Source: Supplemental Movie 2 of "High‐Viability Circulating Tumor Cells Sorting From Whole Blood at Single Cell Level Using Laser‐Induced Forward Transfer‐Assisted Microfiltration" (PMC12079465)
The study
The authors spike human lung cancer cells into undiluted healthy donor blood to mimic CTCs, trap them by size on a transparent two-layer Parylene C microfilter (wide micropores above narrow ones), and test whether single cells can be picked out with a pulsed laser.

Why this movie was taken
It shows the picking step. The filter is bonded to glass coated with 50 nm titanium nitride, which absorbs the laser; one 5 ns pulse (300 nJ) is aimed at a chosen micropore. The receiver is a thin glass coverslip. Bright-field and fluorescence microscopy are used, with live staining: CK7 (Alexa Fluor 555) marks tumour cells, CD45 (Alexa Fluor 488) white blood cells, Hoechst nuclei. The line is not stated for this movie (A549-mCherry or PC-9). It opens with a title card and has lettered captions; the last frame is labelled (c). The paper does not explain the red crosshair. Scale bar 10 µm in the last frame; no clock is seen in the frames supplied, and playback speed is not stated.

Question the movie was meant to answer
What happens to a selected cell, its micropore and the receiver surface when the laser is fired?

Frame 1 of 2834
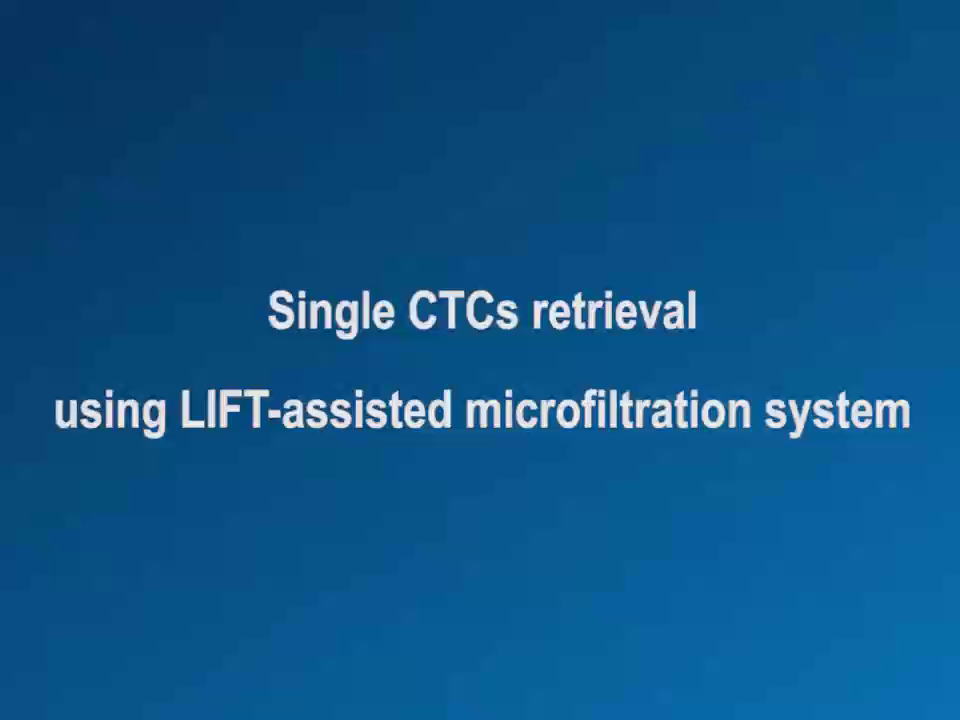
The system is a lung cancer cell caught among blood cells, standing in for a circulating tumour cell, the rare kind shed by a tumour that can seed metastases. Epithelial tumour cells are generally larger and stiffer to squeeze through a pore than most blood cells. Red cells deform and pass easily, while some white cells, with their bulky nuclei, are retained too. The two-layer filter exploits this: a tumour cell should settle in a wide micropore and be stopped by the narrow one beneath. Because size alone cannot establish identity, CK7, an epithelial keratin, marks the tumour cell, CD45 marks leukocytes, and Hoechst shows that a nucleus is present.

The experiment asks whether one such cell can be expelled on command. The titanium nitride should absorb the nanosecond pulse and heat abruptly, probably driving a brief vapour bubble or pressure jet that pushes cell and fluid from the pore to the coverslip. The cell would be a passive passenger, and its membrane must withstand the shear if it is to remain useful for culture or sequencing.

At this point only the title card announcing single-CTC retrieval is shown, so no cell, pore or marker can yet be assessed, and capture, identity and viability all remain open.

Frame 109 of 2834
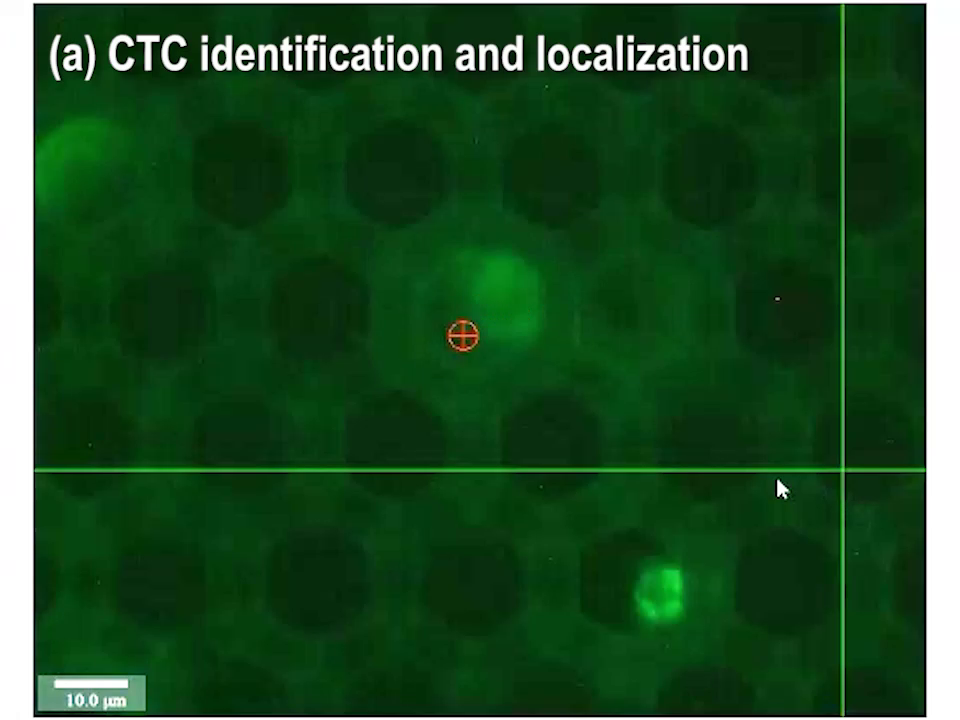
The filter is holding a few nucleated-cell-sized bodies while most neighbouring pores stay empty of signal, as expected if red cells and plasma have largely passed through. Three fluorescent bodies stand out. One, roughly 12–14 µm across, nearly fills a pore of similar width beside the crosshair, and its soft outline suggests it sits partly out of the focal plane, perhaps down in the well. Another of similar size lies at the field's edge. The third is smaller, about 6–8 µm, brighter and patchy, lodged at a pore rim.

The caption calls this step CTC identification, but only one fluorescence channel is displayed and its marker is not named. If it is CD45, the small bright body is probably a leukocyte or fragment, and the large cells' weaker glow could be background or low staining. If it is CK7, the reading changes. Size favours the central cell as the tumour cell, but identity needs CK7, CD45 and Hoechst compared together. No ejection is visible yet.

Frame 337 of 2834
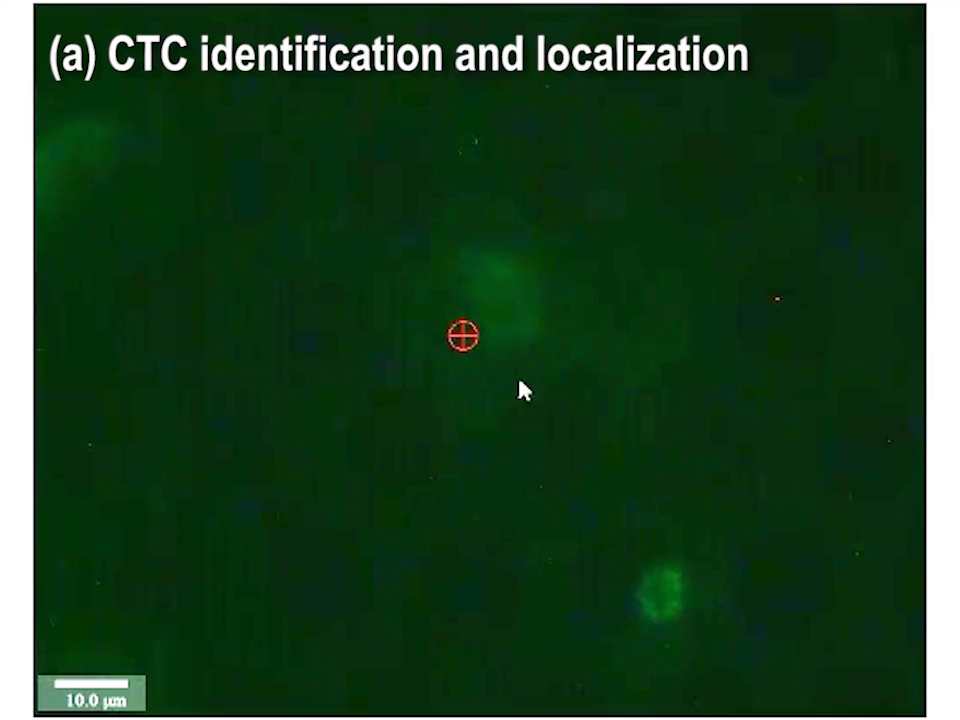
The captured cells stay lodged where they were; what changes is their fluorescence, which fades steadily along with the glow of the cell-free filter between them. Because the polymer dims too, this is probably photobleaching or weaker excitation rather than cells losing antigen, leaking dye or dying, though the frames cannot separate bleaching from a lamp change. Parylene C is known to autofluoresce, which would explain why the walls glowed and the open pores looked dark.

The fading does not separate the cells by identity. The large cell beside the crosshair and the small body each lose about 60% of their signal above the open pores, and the walls about 70%; the large cell nears the background only because it began dimmer. What differs is the pattern. The small body keeps a patchy rim around a dimmer centre, as expected of a surface protein on a leukocyte if this channel is CD45. The large cell has only a diffuse glow, which could be weak staining, autofluorescence or out-of-focus light. That would favour the large cell as the CD45-low tumour candidate, but the channel is unnamed and CK7 has not been shown. Nothing has been ejected.

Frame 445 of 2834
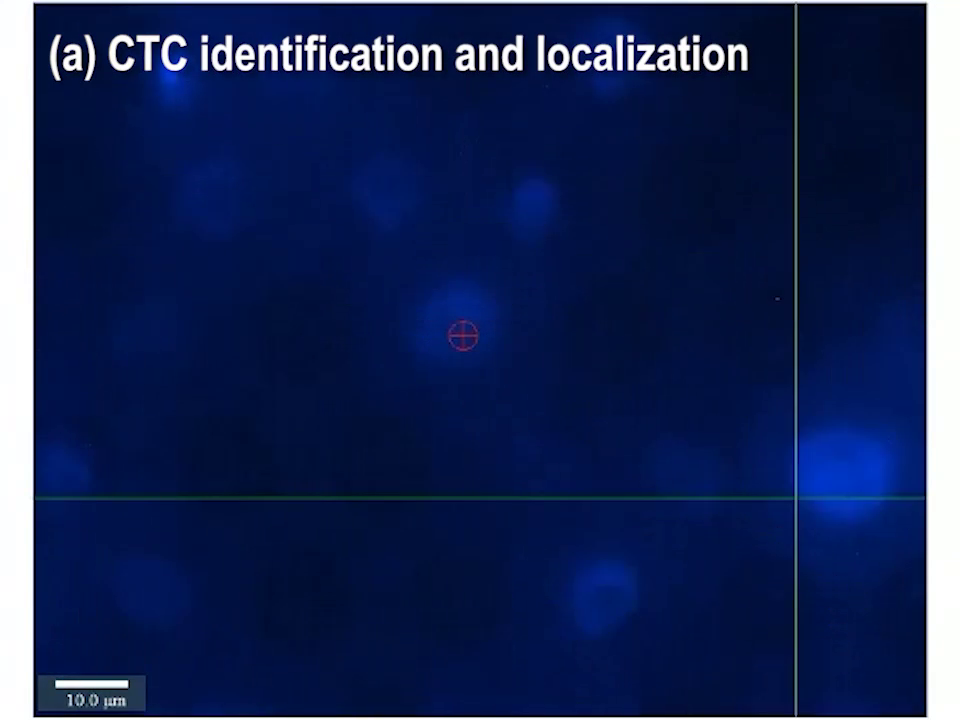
The filter is holding more nucleated cells than the previous channel revealed, in what is almost certainly the Hoechst channel. Two large nuclei, about 11-14 µm across with blur, lie near the crosshair among smaller ones of roughly 5-9 µm. All cells and the background brighten together, pointing to a camera or lamp adjustment rather than dye uptake. My earlier impression of mostly empty pores therefore probably reflected which cells carried the first marker. The small rim-stained body does contain a nucleus, about 5-6 µm wide, as a leukocyte would.

The stage then carries the same cells about 56 µm across the field, with a brief overlap of old and new views; the nuclei keep their relative spacing, so none has been ejected. One of the large pair, in the well of the large diffuse cell seen in the first channel, is now the bright nucleus near the field's edge; its partner has left view. The dimmer nucleus now under the crosshair belongs to the other large cell, which lay at the edge of the first field. Both cells that the first channel showed as large and diffuse are therefore nucleated.

Large nuclei are typical of cancer cells, and the smaller ones, some ring- or crescent-like, are probably leukocytes. Focus and pore shape also affect this, and Hoechst stains both types, so CK7 must still decide.

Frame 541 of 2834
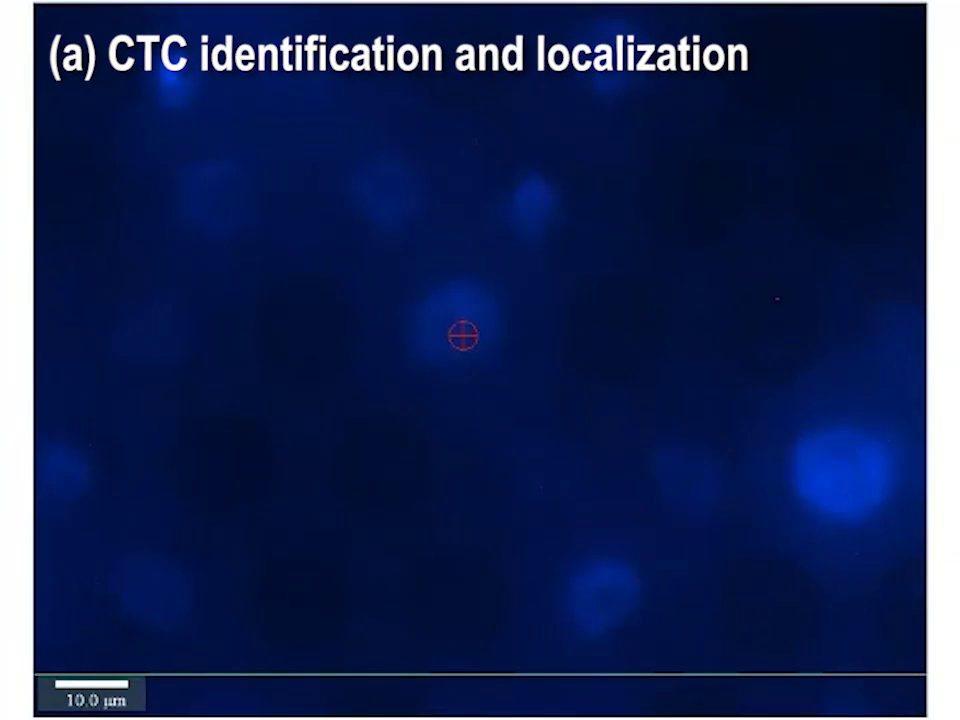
The trapped cells stay put, with no visible nuclear shift, rounding or loss of Hoechst signal. They are therefore held firmly by the filter, with no sign of flow or of a laser pulse. Their signal stays nearly steady, unlike the first channel's fading, so no bleaching or dye loss is evident here.

The bright nucleus near the field's edge, now slightly crisper, is about 13 µm wide, similar to the faint dark discs that are probably empty pores. Its cell may therefore fill its well, and its slightly flattened outline could reflect contact with the wall. Hoechst signal scales with DNA content, and lung cancer lines are commonly aneuploid, so a large, bright nucleus fits a tumour cell. Focus, dye uptake or two overlapping cells could also explain it. The nucleus under the crosshair is nearly as wide but much dimmer, perhaps from defocus, so the crosshair alone does not establish the target. CK7 remains the missing test.

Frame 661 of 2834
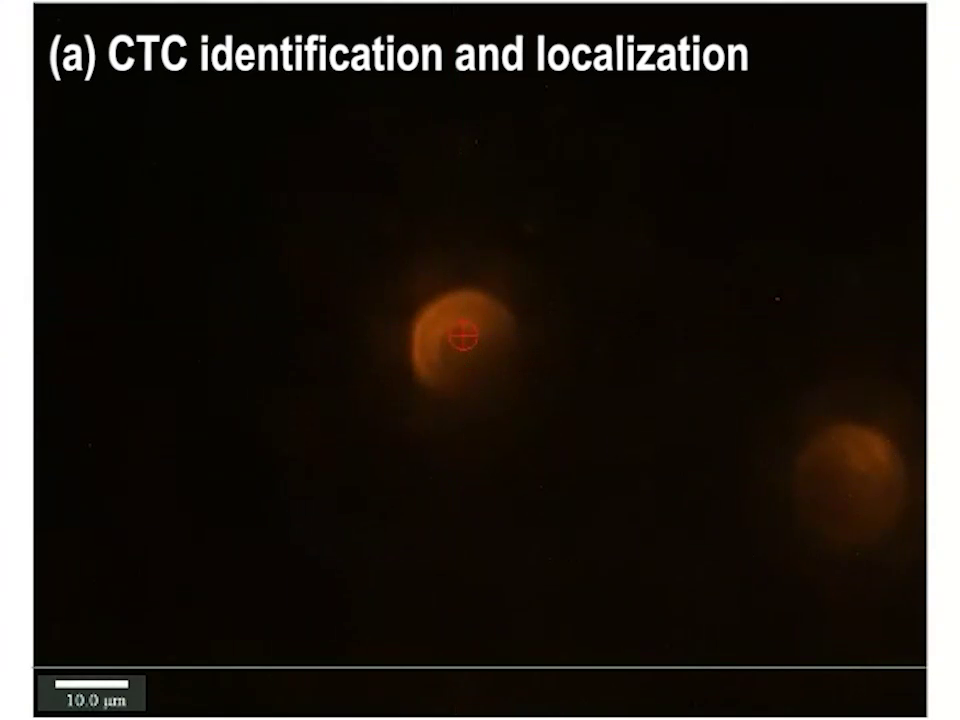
Two of the trapped cells now carry tumour-type signal in what is most likely the CK7 channel: the cell under the crosshair, about 14 µm wide, and the one at the field's edge, about 15 µm wide and surrounding the bright nucleus. The smaller nuclei show none, consistent with leukocytes. Nuclear brightness was a poor guide, since the dim-nucleus cell at the crosshair has the stronger signal. Followed back through the stage move, these are the same two large cells that glowed weakly and diffusely in the first channel.

The targeted cell's signal forms a crescent, perhaps because cytoplasmic keratin surrounds an off-centre nucleus, though tilt in the well could look the same. CK7 is intracellular, so live labelling requires antibody entry; if this is A549-mCherry, mCherry could also contribute.

A brief, nearly dark view, probably CD45, showed neither cell nor any obvious leukocytes. Because both cells did glow faintly in the first channel, this view was probably under-exposed or faded, so it offers only weak negative evidence. Both cells then shift together by about 2 µm, bringing the brighter one closer to the crosshair: probably stage alignment for targeting, not release.

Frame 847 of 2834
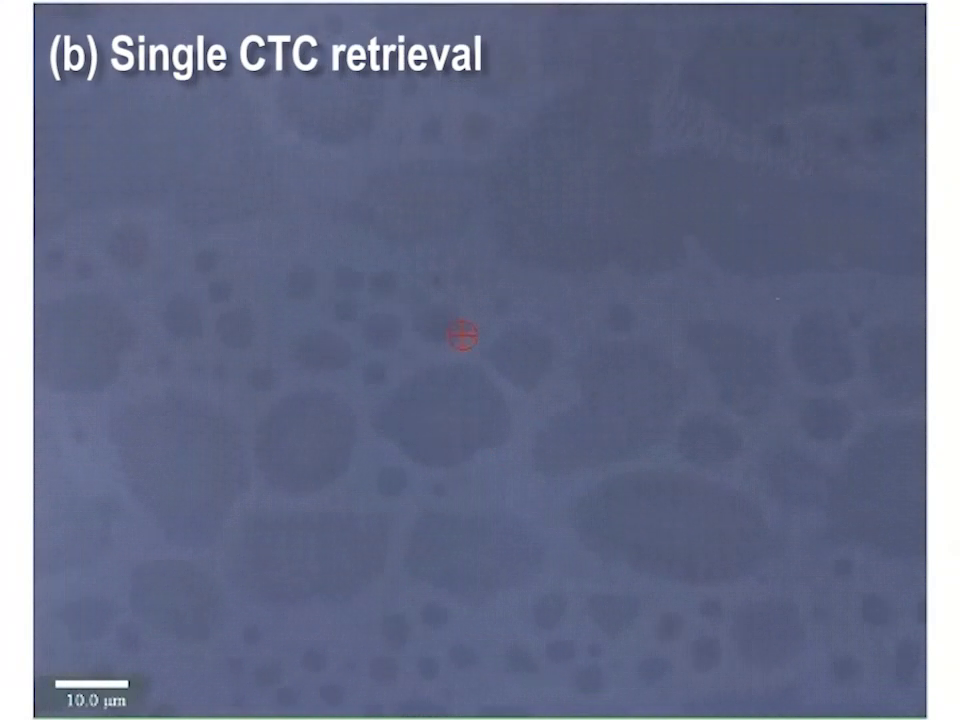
The filter geometry that traps the tumour cell is now visible. Bright-field shows a honeycomb of wide hexagonal wells, about 13 µm across, each over a narrower opening of about 6 µm. A lung cancer cell can drop into the well, but its nucleus probably resists squeezing through the lower opening. Both CK7-positive cells map onto wells of this lattice, so their 14-15 µm signal outlines may partly reflect confinement and blur rather than free-cell size. The targeted well looks much like its neighbours, some of which hold textured or crescent-edged bodies, showing why markers are needed to choose it.

The well stays unchanged until the view switches to a surface of irregular patches, about 2 to 25 µm wide, captioned as retrieval. This is probably the receiver coverslip, with the patches being droplets condensed from the moist filter: they vary widely in size, and some seem merged. None is recognisable as a cell. No ejection is seen, so this probably shows the receiver before the pulse.

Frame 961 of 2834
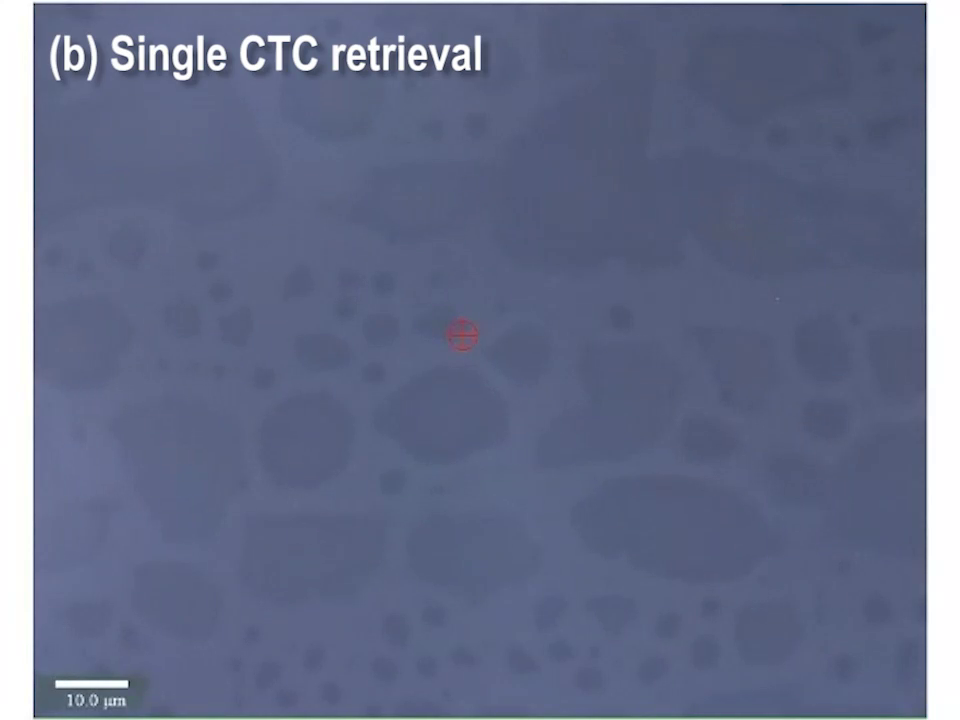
The receiver surface stays as it was: no cell arrives and no splash spreads, so nothing here indicates that a laser pulse has delivered material to this field. The patches, both large and small, keep their outlines and neighbours without growing, shrinking or merging, and their slight changes in contrast do not amount to a lasting change.

If these are condensed droplets, as I suggested, evaporation and condensation are probably near balance in the narrow, humid gap, with droplet edges pinned to the glass. A static residue film would look the same, so this stability does not settle the matter. Moisture could matter biologically, since it would probably cushion a landing cell and slow its drying. The interval gives a stable baseline for judging any new cell-sized deposit near the crosshair. The tumour cell's well is not in view, so its present state cannot be checked.

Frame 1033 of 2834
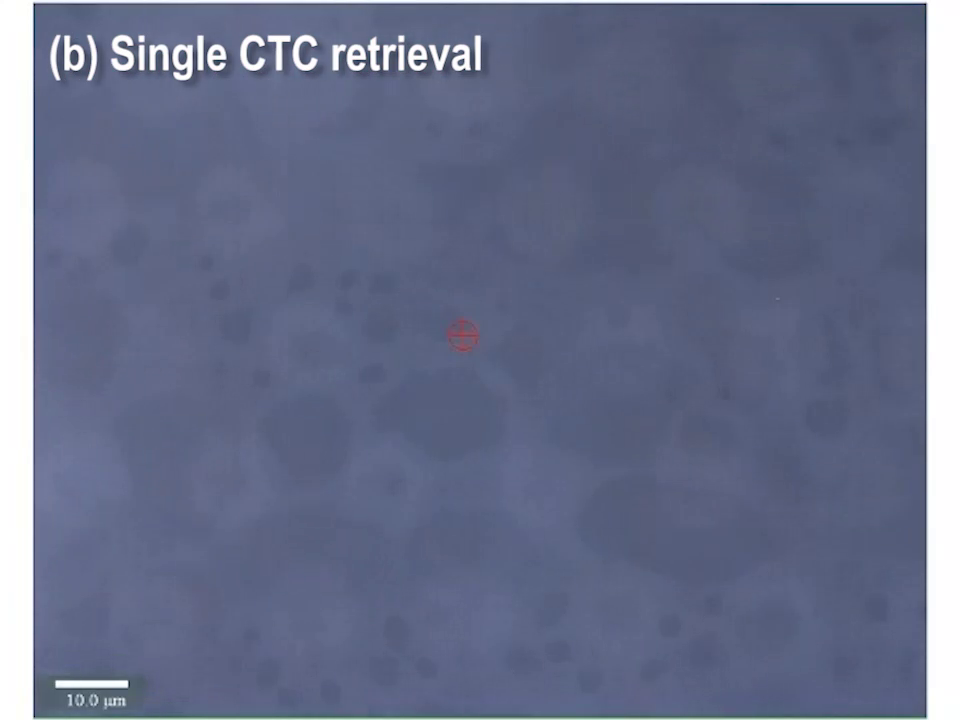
The laser has now fired: speckled, fringed light floods the field, as expected of scattered coherent light rather than CD45 staining. This fits my reading that the receiver was previously seen before the pulse. The flash holds one unchanging pattern for no more than about 15 movie frames and is then gone, so it is probably a single camera exposure shown repeatedly. The 5 ns heating, and any vapour bubble it drove, probably ended well within that exposure, so the launch itself is not resolved. Heat from so short a pulse should diffuse only tens of nanometres into water, so the cell was probably pushed more than cooked.

The droplet-like patches keep their outlines and neighbours afterwards, arguing against a broad splash across this field. One or two specks, about 1-2 µm wide and 30-40 µm from the crosshair, become distinct just after the flash and may be stray debris. No convincing new cell appears near the crosshair, though an unstained, defocused cell could be missed.

The patches then blur in place as pale rings spaced like the wells emerge, probably as focus moves from receiver to filter. The targeted well is not yet sharp enough to tell whether its cell has left.

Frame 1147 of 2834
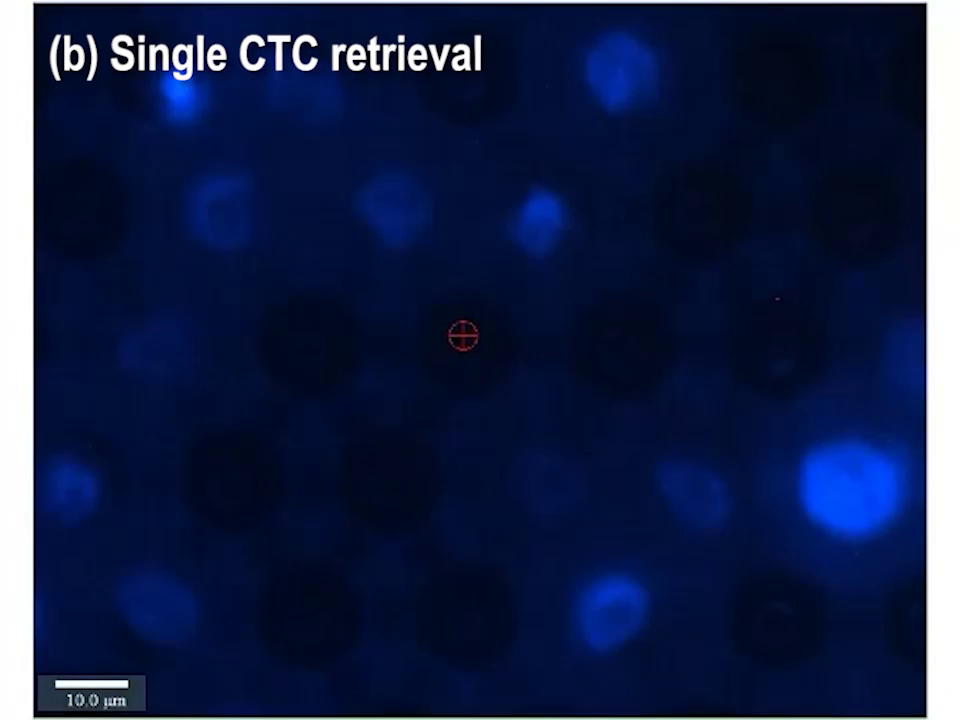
The targeted tumour cell has left its well, the first direct evidence that the pulse worked. Its Hoechst-stained nucleus is gone: the site under the crosshair is now a dark disc about 13 µm wide, like the neighbouring empty wells. Nuclei one well-spacing away (about 20 µm) remain, as does the bright nucleus of the other CK7-positive cell, so the push was confined to one pore.

The polymer well keeps its hexagonal outline, with no visible tearing. A dark, off-centre mark now covers most of its narrow opening, which matched its neighbours before the pulse. It probably marks titanium nitride removed or altered by the laser; another, non-targeted well already had a dark opening beforehand, so that one is not this pulse's work. At first the whole targeted well is also dim, its wall about three-quarters as bright as a neighbour's. Within this interval the wall recovers to about nine-tenths and the dark mark shrinks, perhaps as displaced fluid resettles or a residual bubble dissolves.

Loss of the nucleus alone cannot separate intact transfer from rupture, which would also scatter DNA. Landing on the receiver and viability remain unproven.

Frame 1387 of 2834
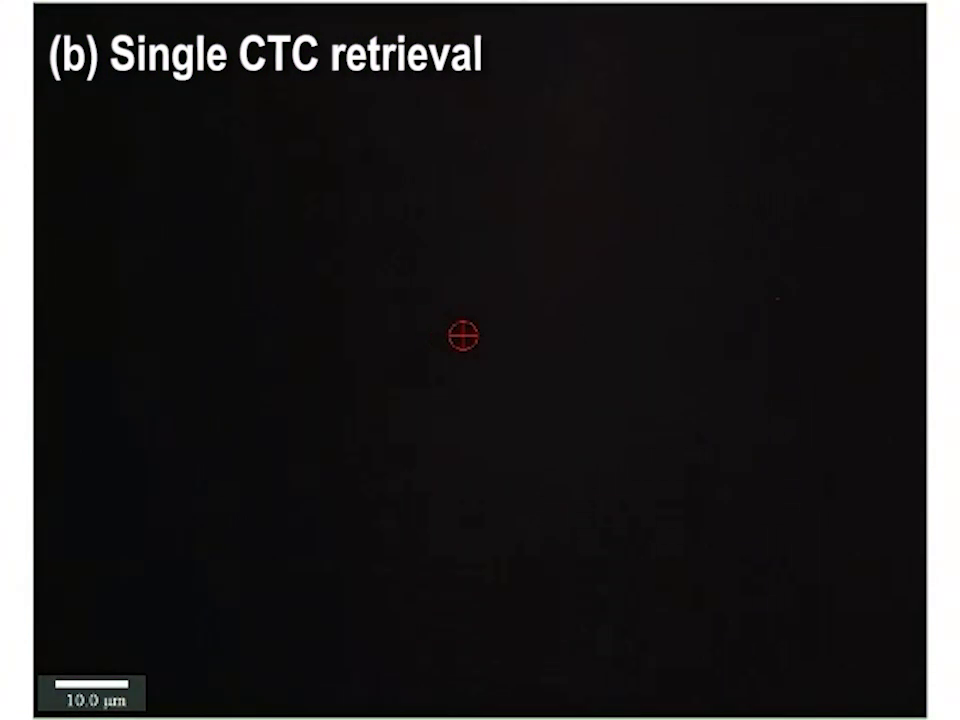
The targeted tumour cell's keratin has left along with its nucleus: in what is probably the CK7 channel, its well is dark, although it earlier held the stronger of the two signals. The other CK7-positive cell, about 55 µm away, serves as an internal control. It still glows as a disc about 15 µm wide, so neither channel failure nor general bleaching explains the loss. No labelled remnant or halo is visible around the emptied well, which argues against the cell bursting and leaving its cytoplasm there, though fragments could have been expelled too.

The bystander keeps a rounded outline and a brighter cap on one side, perhaps keratin crowded beside its nucleus, so the pulse caused it no visible structural damage. Its membrane integrity and viability remain untested.

Between the Hoechst and CK7 views comes a short, dim one that is probably the CD45 position, as in the earlier channel order. It shows no discrete signal over the small nuclei, only the bystander, probably as the CK7 view takes over, so it remains weak negative evidence. The bystander's signal then fades as the whole field darkens, consistent with a change of illumination rather than further cell loss.

